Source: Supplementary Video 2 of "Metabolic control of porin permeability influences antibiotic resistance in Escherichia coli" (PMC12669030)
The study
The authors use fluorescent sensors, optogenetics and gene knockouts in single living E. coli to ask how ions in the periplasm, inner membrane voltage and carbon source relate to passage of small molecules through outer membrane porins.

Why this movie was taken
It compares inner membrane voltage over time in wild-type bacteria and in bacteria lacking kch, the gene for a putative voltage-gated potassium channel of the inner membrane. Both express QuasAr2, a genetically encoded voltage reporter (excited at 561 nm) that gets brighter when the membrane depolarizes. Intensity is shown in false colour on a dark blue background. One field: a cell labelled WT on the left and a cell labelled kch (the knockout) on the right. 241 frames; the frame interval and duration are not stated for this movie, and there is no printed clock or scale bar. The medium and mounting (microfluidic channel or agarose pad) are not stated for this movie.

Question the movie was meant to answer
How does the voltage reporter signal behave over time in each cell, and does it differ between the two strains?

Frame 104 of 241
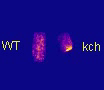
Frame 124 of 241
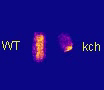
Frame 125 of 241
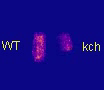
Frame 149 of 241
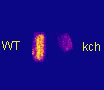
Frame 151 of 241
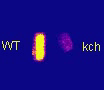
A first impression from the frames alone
One pole flashes repeatedly while the rest of the cell stays at baseline. Seen: at frames 97, 104 and 124 the pole becomes far brighter than the body. The light is strongest at an abruptly cut outer edge, fades inward, and has nearly the same shape each time. Established: a cell a few micrometres long should be nearly equipotential, so pole and body should brighten in proportion. Inference: the likely source is a kch neighbour cropped out of view, which would itself be giving brief bright events. A polar reporter cluster with its own photophysics, or an electrically separate polar compartment such as a nearly completed daughter cell, are alternatives. If light leaks in, single-cell averages would count a neighbour's spikes as this cell's own.

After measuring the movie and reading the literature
Edge light makes one bacterial pole flash alone
In this movie one end of a single potassium-channel knockout bacterium flashes repeatedly while the rest stays dark, and the light is brightest at the cut edge of the picture, outside the cell's own outline, so it most likely comes from a neighbouring cell that was cropped out.

The suspected neighbour is never visible: everything outside the mask is blank, and no raw, phase or membrane image is available. The conclusion below is about where the light peaks; what emits it is inferred.

The observation is real, in one knockout cell of one movie. Between frames 97 and 139 one pole gives seven brief peaks (nine frames above six noise units), up to 2.6 times its usual brightness, while the body stays within about one noise unit in 9 of 9 frames. The pattern is nearly identical each time (median correlation 0.86; quiet frames 0.01). The display clips the brightest frames, so the true rise is larger.

The same cell also gives six whole-cell flashes, which outline its own footprint. Extra light at the mask edge exceeds that two pixels inside in 9 of 9 pole frames but 0 of 6 whole-cell flashes. The pole light therefore peaks outside the cell's own light, where the mask cuts it off. A right-edge source behaves alike in 10 of 10 peaks. Blurred light from a cropped neighbour is the best explanation, about 83%. A reporter cluster lying at the cut (8%) or a sealed daughter compartment (5%) cannot be excluded without the raw field.

Some measurements do not fit neatly. Pole flashes end just as right-edge flashes begin, so there may be one extended or moving source. Right-edge light coincides with whole-cell flashes at frame 198 and nearly at 213-214. Frame 124 coincides with a wild-type brightening. The 48 s knockout panel of Fig. 2d does not show the pole flash, perhaps because it samples the frame before.

The consequence is modest. On this cell's mask average, all six frames above five noise units are whole-cell flashes; at four units 7 of 13 are mainly edge light. A spike count would depend on threshold. Whether the authors' counts were affected is unknown, since the plotted traces do not match this movie's timing.

The paper states that action potentials are absent in kch knockouts, citing this movie, and I found no mention of edge light in the passages read. Fig. 2d appears to sample this recording, with a faint edge tick at 72 s. Fig. 3 and Extended Data Fig. 6 show no knockout voltage.

Neighbour light contaminating single-bacterium measurements is already described, including in mother machines (PMC11368818). What is left as new is only this brief-flash example. The six whole-cell flashes deserve more attention than the pole, but with one cell and no photophysics control they are a lead.

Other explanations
- Polar reporter cluster with its own photophysics, about 8%. For: this cell has a bright lower-pole patch. Against: that patch (row ~47, column ~66-67) brightens with whole-cell flashes, while pole flashes peak nearer the cut (columns ~69-71) in 9 of 9 frames. Not excluded: a cluster lying right at or beyond the cut.
- Electrically separate compartment of the same cell, such as a nearly divided daughter, about 5%. Needs a septum image, which is not available. A sister beyond the cut would be a form of neighbour. Whole-cell flashes leave the strip nearly dark (0 of 6 edge-peaked).
- Loose or drifting cell or particle, about 3%. Against: shape correlation 0.86. The shift from pole to right edge at 139-141 leaves some room.
- Illumination, codec or splice, <1%: body flat in 9 of 9.
- Local voltage change in one continuous membrane, <1%: a cell this small is nearly equipotential (established knowledge), and the light peaks outside the footprint.

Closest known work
- PMC11368818 (opened; Npj Imaging 2024), nearest: light from bacteria bleeds into neighbours and biases single-cell intensity, noise and correlations, including within a mother machine trench. Same: neighbour light counted as a cell's own. Left as new: only that here it is brief voltage-reporter flashes at a mask cut, in one cell of one movie.
- PMC11928028 (opened; eLife 2025): kch deletion removes the second ThT peak under blue light; slow dye responses, no polar light in the passages read.
- PMC7406350 (opened; eLife 2020): PROPS and GCaMP transients in E. coli, uncoordinated between neighbours, from whole-cell means; no kch or pole flashes in the passages read.
- PMC9847958 (search abstract only): uncorrelated single-cell depolarizations in Neisseria colonies.

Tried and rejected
- Illumination flicker, codec trouble, identical frames: rejected.
- Colour inversion by nearest plasma colour misread edge pixels (chroma subsampling); luma used instead.
- "Edge light explains every apparent spike of this kch cell": rejected. All 6 mask-mean frames above 5 sd are whole-cell flashes. At 4 sd, 7 of 13 frames are mainly edge light (97, 98, 104, 124, 141, 214, 239), with 214 directly after a body flash; at 3 sd 21 frames pass.
- Full independence of right-edge source and whole-cell flashes: not upheld at 198 and 213-214.
- Half-maximum length of the right-edge source discarded: the thresholded set extended beyond the cell (29.6 px).
- Video 1 as control: unsuitable, different probe.

